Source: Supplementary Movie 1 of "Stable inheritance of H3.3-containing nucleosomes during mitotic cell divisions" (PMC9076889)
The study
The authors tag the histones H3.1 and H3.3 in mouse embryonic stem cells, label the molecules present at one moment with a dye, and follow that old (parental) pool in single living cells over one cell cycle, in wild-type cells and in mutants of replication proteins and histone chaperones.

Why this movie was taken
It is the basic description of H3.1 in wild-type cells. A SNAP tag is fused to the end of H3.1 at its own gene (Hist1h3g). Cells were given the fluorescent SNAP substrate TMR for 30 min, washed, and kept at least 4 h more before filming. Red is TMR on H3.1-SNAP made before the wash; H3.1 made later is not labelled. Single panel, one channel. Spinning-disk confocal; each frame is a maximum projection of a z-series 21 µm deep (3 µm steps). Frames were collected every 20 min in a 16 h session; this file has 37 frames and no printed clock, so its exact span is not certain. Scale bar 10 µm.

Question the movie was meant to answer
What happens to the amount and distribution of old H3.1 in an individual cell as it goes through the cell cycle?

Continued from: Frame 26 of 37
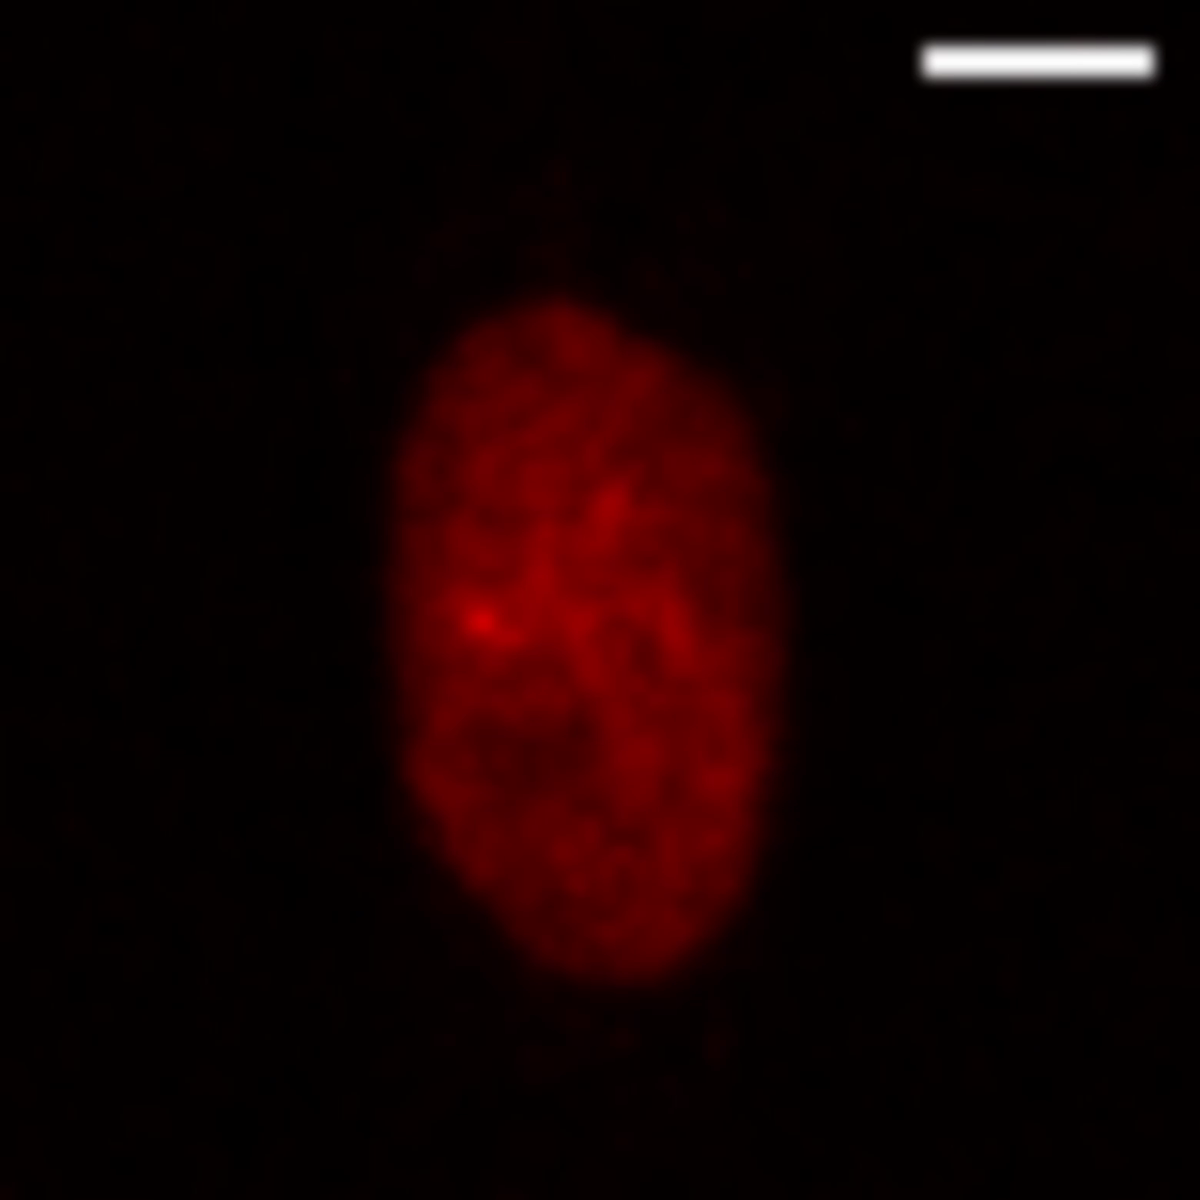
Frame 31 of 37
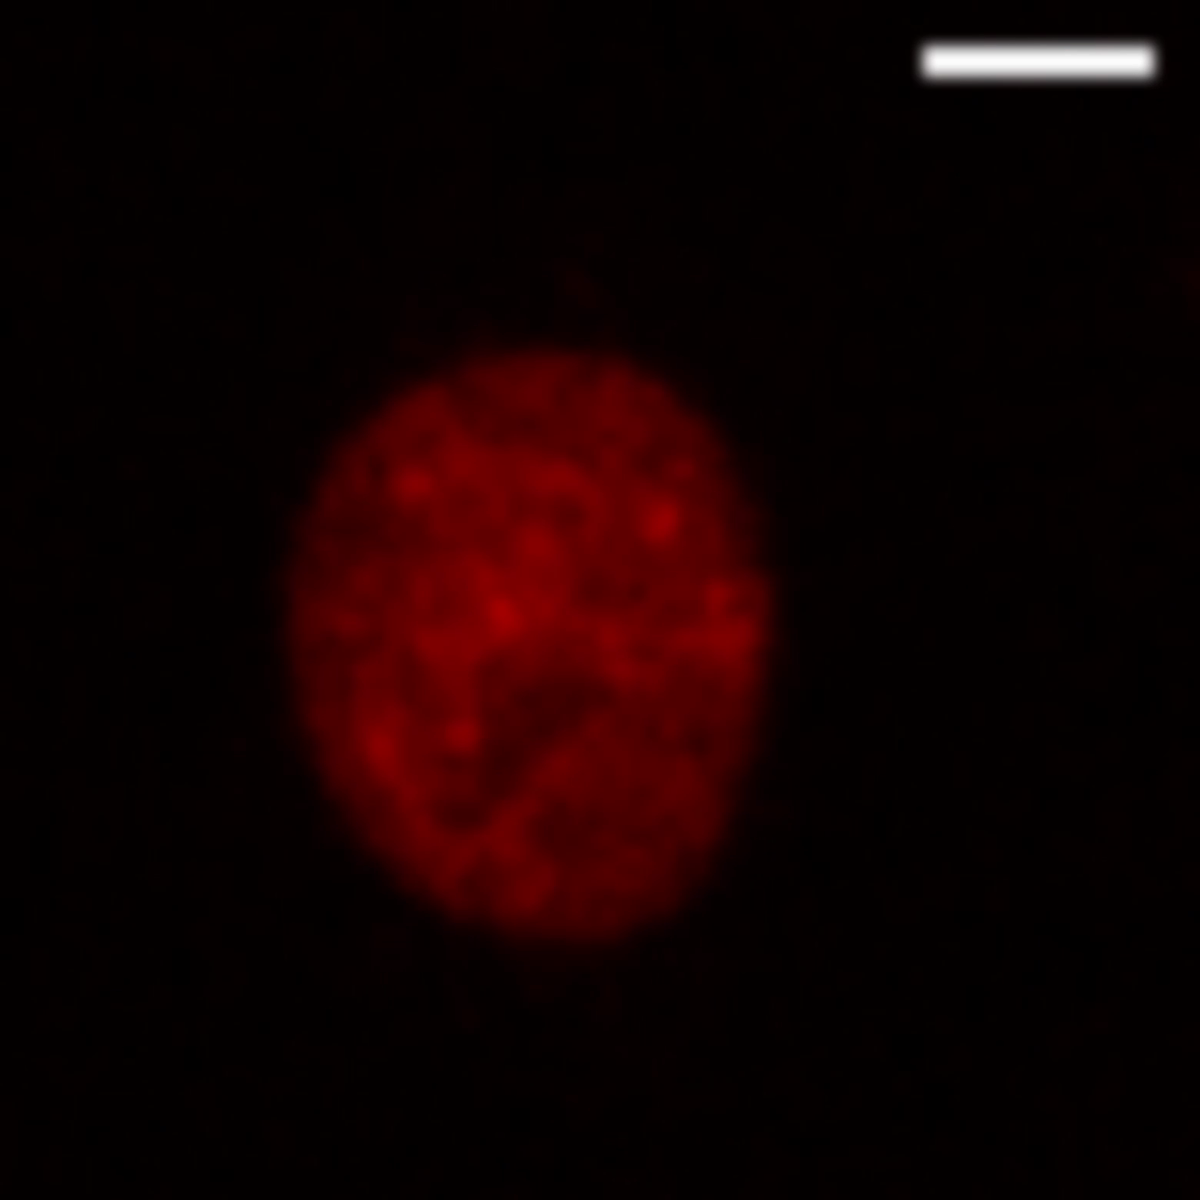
The cell remains in interphase, and its nucleus widens and rounds while keeping its old H3.1. It narrows to about 14 by 31 µm at frame 27, then widens over the next two frames and shortens mostly in the last, reaching about 21 by 26 µm. The narrowing is useful: projected area drops by about 14% and TMR per area rises by about 11%, so the summed signal hardly moves. It therefore tracks content well even as shape changes. Beneath these swings the nucleus keeps growing in projection, ending about 60% larger than in frame 1, while TMR per area is down by about a third and the sum is unchanged. That is what a fixed histone pool in an enlarging S or G2 nucleus should do, though flattening may contribute. One flank is almost straight at frame 29 and bulges out again afterwards, as the nucleus also shifts several micrometres and returns, so external forces probably still act on it.

Several compact foci are now separate, and the probable nucleolar pocket is long and irregular. Spreading or turning could unstack probable chromocentres; very early condensation is possible, but no chromosomes are visible. The far-side focus reappears and persists, so its loss at frame 26 was temporary.

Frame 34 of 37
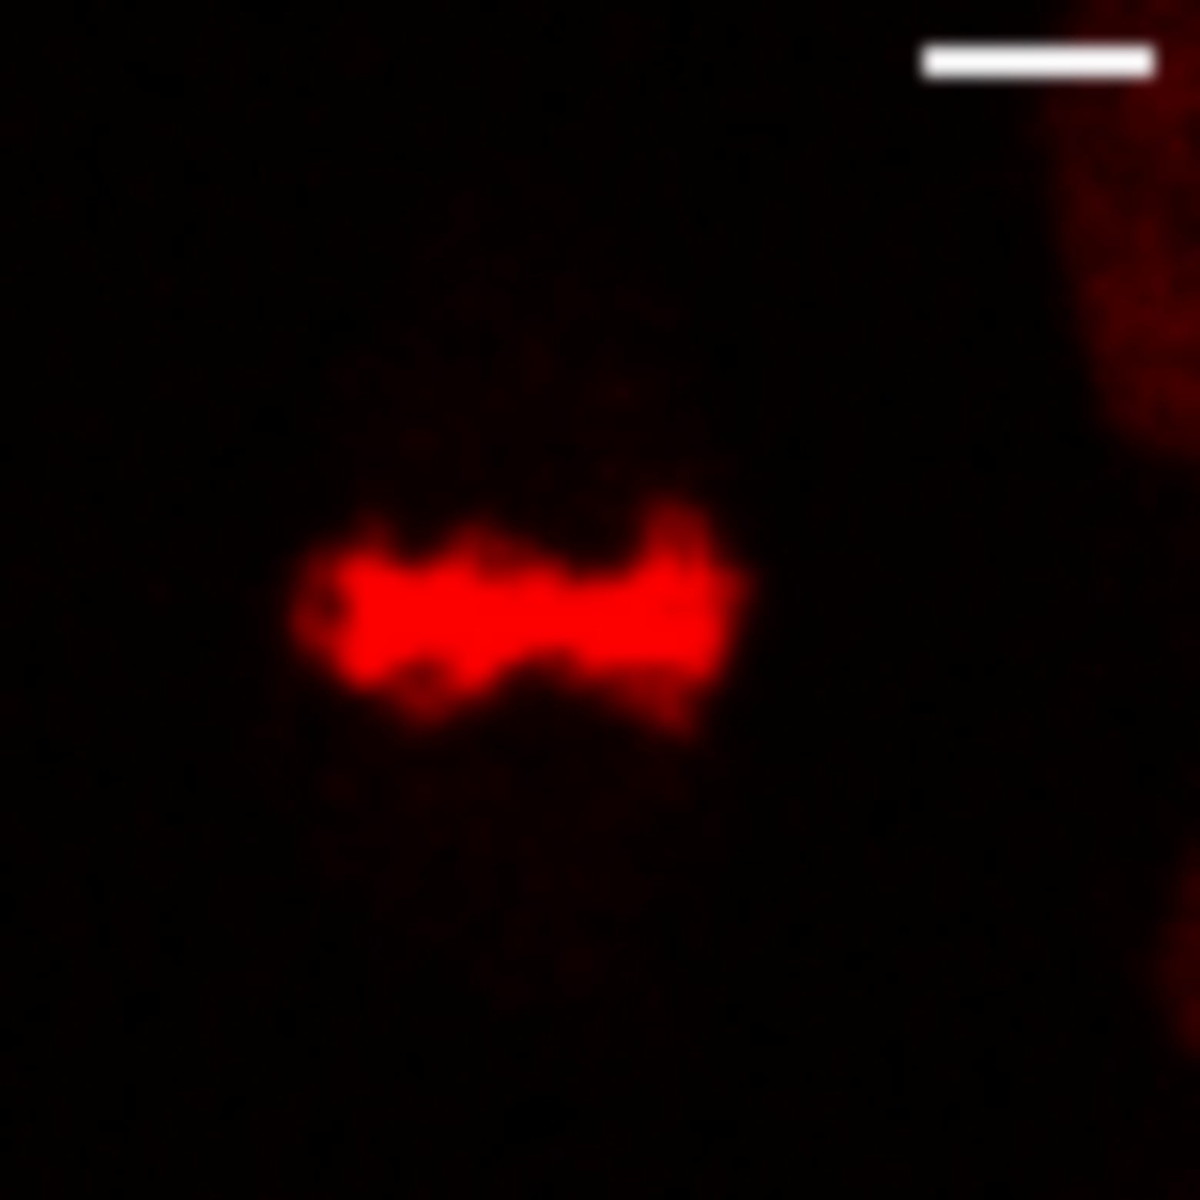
The cell enters mitosis and packs its old H3.1 into a metaphase, or late prometaphase, plate. Chromatin is already coarser at frame 32, with thread-like strands beside the nucleolar pocket; by frame 33 the pocket is partly filled and the foci are less distinct. This is probably prophase beginning by frame 32, with the summed TMR still unchanged. One frame later, about 20 min, a plate about 20 µm long with a dense core about 5 µm thick lies across the former long axis of the nucleus. Nuclear envelope breakdown and spindle capture must have occurred between frames. Chromosome arms project from the plate, and no sisters have separated.

TMR cannot be replenished, so the sharp brightening reflects compaction; neighbouring interphase nuclei stay dim. A faint haze now surrounds the plate on both sides, only a few per cent of the signal, so nearly all visible old H3.1 stays chromosome-bound. Saturation makes the plate's own total an underestimate.

Mouse ES cycles in serum and LIF last about 11–14 h, with only about 2 h of G1 (PMC6541595). Most of S phase therefore probably fell within the more than 10 h of interphase filmed here, making the steady label consistent with efficient recycling of parental H3.1 at forks.

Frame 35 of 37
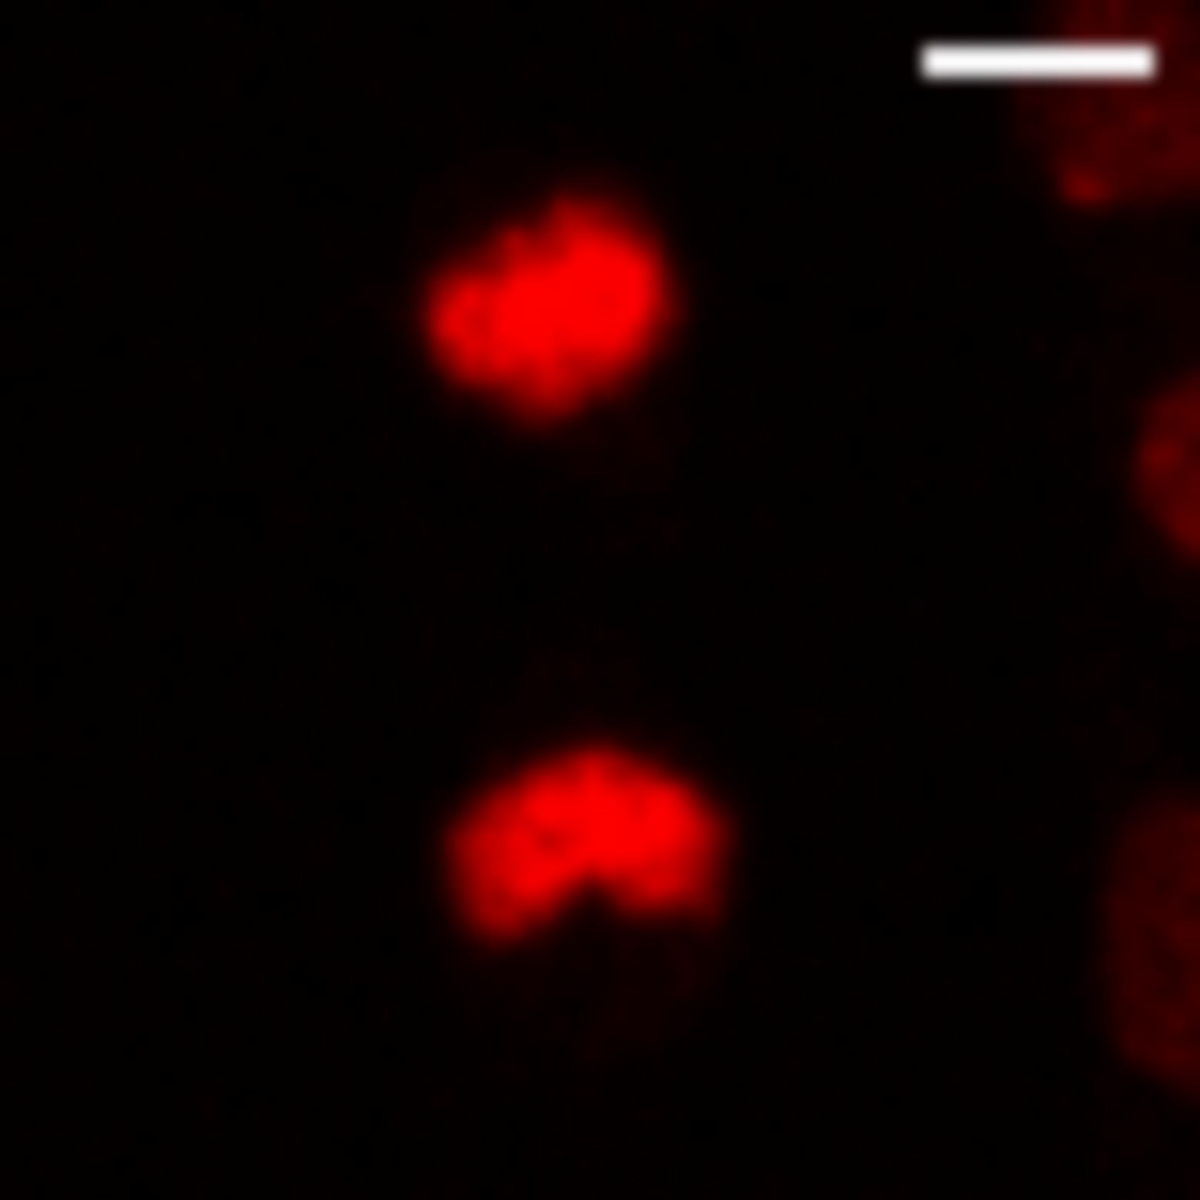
The cell has passed through anaphase and divided its old H3.1 between two daughter chromatin masses, now in late anaphase or telophase. Within one frame, about 20 min, APC/C must have triggered separase to cut cohesin. The sister sets have moved to opposite sides of the former plate, and their centres are about 23 µm apart. That spacing implies spindle elongation (anaphase B) as well as chromosome-to-pole movement. One mass is a crescent notched on the side away from its sister, probably where chromatin wraps around a spindle pole. No labelled bridge or laggard lies between them. Cytokinesis cannot be seen without a membrane marker.

Both sets carry strong TMR and little haze surrounds them, so old H3.1 travels with the chromosomes. This fits near-equal halving, though saturation prevents measuring it. Such equality would not prove symmetric recycling at forks: leading and lagging synthesis alternate along each chromatid, so strand bias would largely average out per daughter. The crescent's granular, less saturated texture may reflect its halved content, early decondensation or both.

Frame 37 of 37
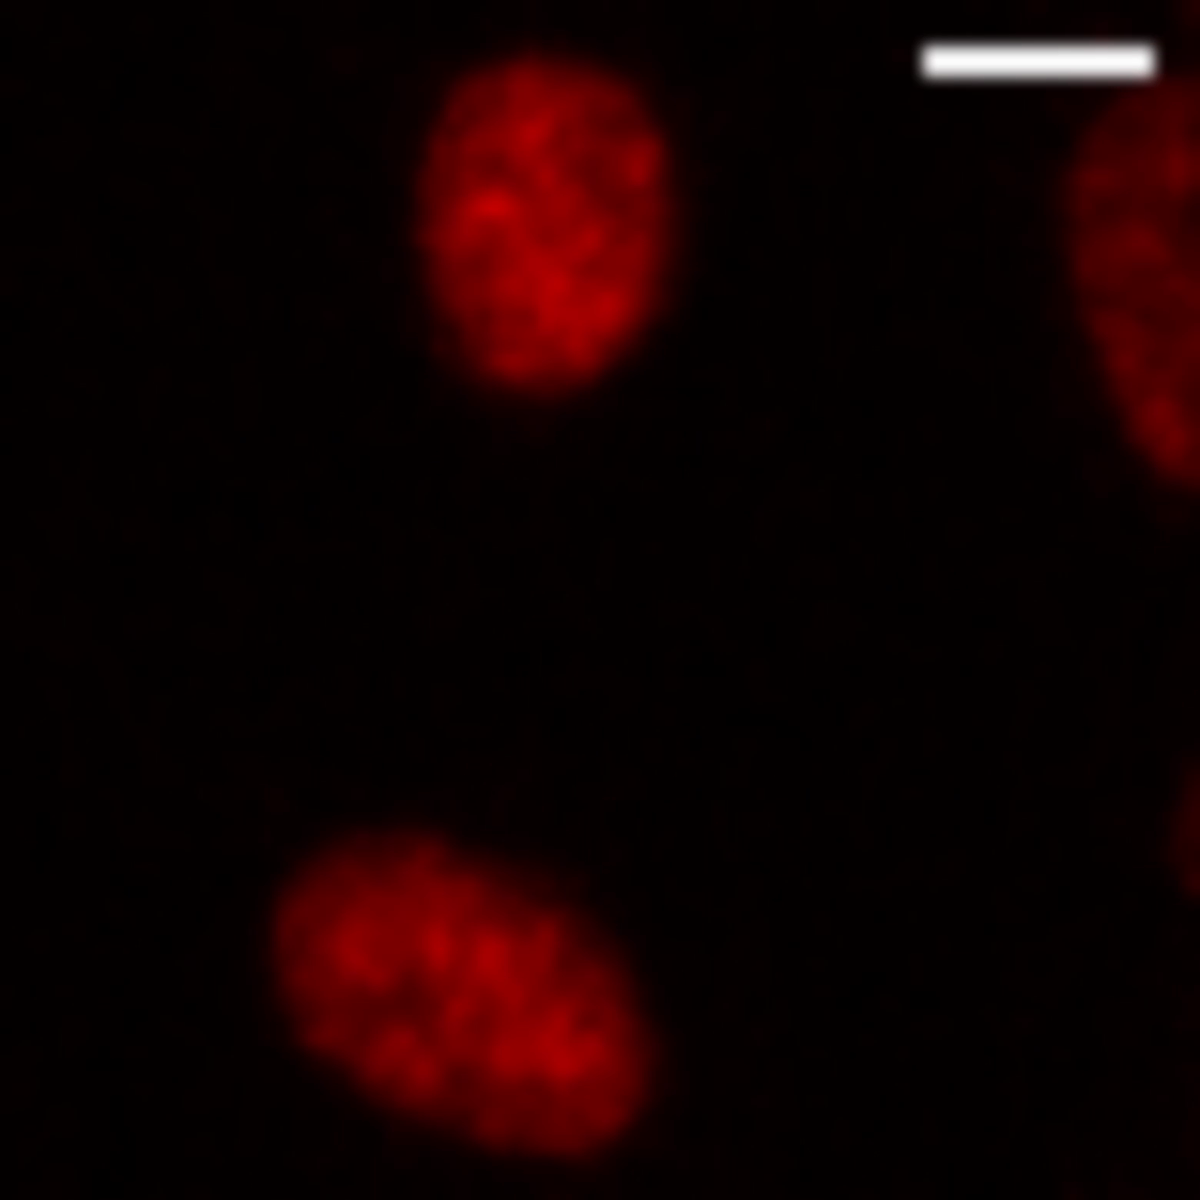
The two daughters leave mitosis and enter early G1, carrying old H3.1 into separate nuclei. Most decondensation occurs within one frame, about 20 min: as Cdk1 activity falls, phosphatases probably undo condensation while envelopes reform and import swells the nuclei. Both are smooth ovals at frame 36, though one keeps a shallow dent on its pole-facing side, which fills out by frame 37. This supports my spindle-pole reading of the notch. Their centres separate from 23 to about 27, then 34 µm, probably as the daughters respread and move apart.

TMR dims mainly because chromatin unpacks. Nothing is saturated now, so the shares can be compared: the larger daughter, about 11 by 18 µm, is dimmer per area than its sister, about 11 by 15 µm, and they hold about 52% and 48% of the summed signal. Each therefore inherits close to half. Together they hold about 90% of the mother's interphase signal; overlap within compact nuclei, focus or a small loss could account for the rest. Patchy labelling returns by frame 37, probably including reforming chromocentres. Little cytoplasmic haze argues against wholesale release. This cell therefore fits retention of old H3.1 until mitosis shares it between daughters.

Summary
Old H3.1 was kept at a steady amount through a long interphase, then travelled on the chromosomes and was shared almost equally between two daughters. Times assume 20 min per frame. TMR cannot be replenished, so it follows histones made before the wash. In other work, MCM2 and POLE3/POLE4 help pass parental H3–H4 to both daughter strands as forks advance.

From 0 to about 10 h (frames 1–31), the cell remained in interphase. Its nucleus repeatedly lengthened, narrowed and rounded, and grew by about 60% in projected area. TMR per area fell by about a third, but TMR summed over the nucleus stayed within a few per cent. It stayed nuclear, with probable chromocentres and a nucleolar pocket. S phase was not marked. Chromatin coarsened by about 10 h 20 min (frame 32, probably early prophase) and formed a metaphase or late prometaphase plate by 11 h (34). Sister sets were well separated by 11 h 20 min (35), had become smooth oval nuclei by 11 h 40 min, and entered early G1 by 12 h (37).

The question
The movie answers this well for one cell. Distribution: old H3.1 remains in chromatin (1–33), concentrates with the condensing chromosomes (34), goes to both sister sets (35) and persists in both daughter nuclei (36–37). Amount: the nuclear total is flat through interphase, so the dimming is dilution over a growing nucleus, not loss or strong bleaching. The daughters then hold about 52% and 48% of their combined signal, together about 90% of the mother's. Mitotic totals are clipped by saturation, and a maximum projection is only a proxy for content, although it held steady through sharp shape changes.

Other cells from the same paper support this. A second wild-type H3.1 cell, followed from one mitosis to the next, also keeps a flat total and splits it nearly evenly. By contrast, an Mcm2-2A cell and an Mcm2-2A Pole4-knockout cell lose roughly 12–14% before mitosis, so this measure can detect loss. In a wild-type geminin-reporter cell, geminin begins to rise about 12 h before mitosis, so most of S phase probably fell within this movie. Recycling at forks is still inferred, not seen. Independent work finds that losing both the MCM2 and POLE4 pathways releases some parental histones into the soluble pool (PMC11837984).

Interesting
The interphase nucleus deforms strongly and reversibly (1–31), yet keeps its labelled chromatin. External forces on a soft nucleus are likely, though turning contributes. Shape change is certain; cause is not. Image actin and lamins in full 3D at shorter intervals, with and without myosin II inhibition.

The plate lies across the nucleus's former long axis (compare 26 and 34), and the daughters separate along that axis. The elongated cell may orient its spindle, as Hertwig's rule predicts. The geometry is clear, but one division is weak evidence. Test many cells with membrane and tubulin markers, or on adhesive patterns that set cell shape.

Labelled foci stand out less in the new daughters (37) than in the mother (1 and 26). In fixed mouse ES cells, total H3.1/2 enrichment at chromocentres is likewise lowest in G1 and early S and rises by mid-to-late S (PMC12134209). New H3.1 deposition cannot explain a change in the old, labelled pool, so reassembly or loosening of the chromocentres themselves is a simple guess. In the second wild-type cell the foci do sharpen again within about two hours of division. Confidence is low in so few cells. Add DNA or HP1 and PCNA markers, and measure TMR per DNA in chromocentres from mitosis through S phase.

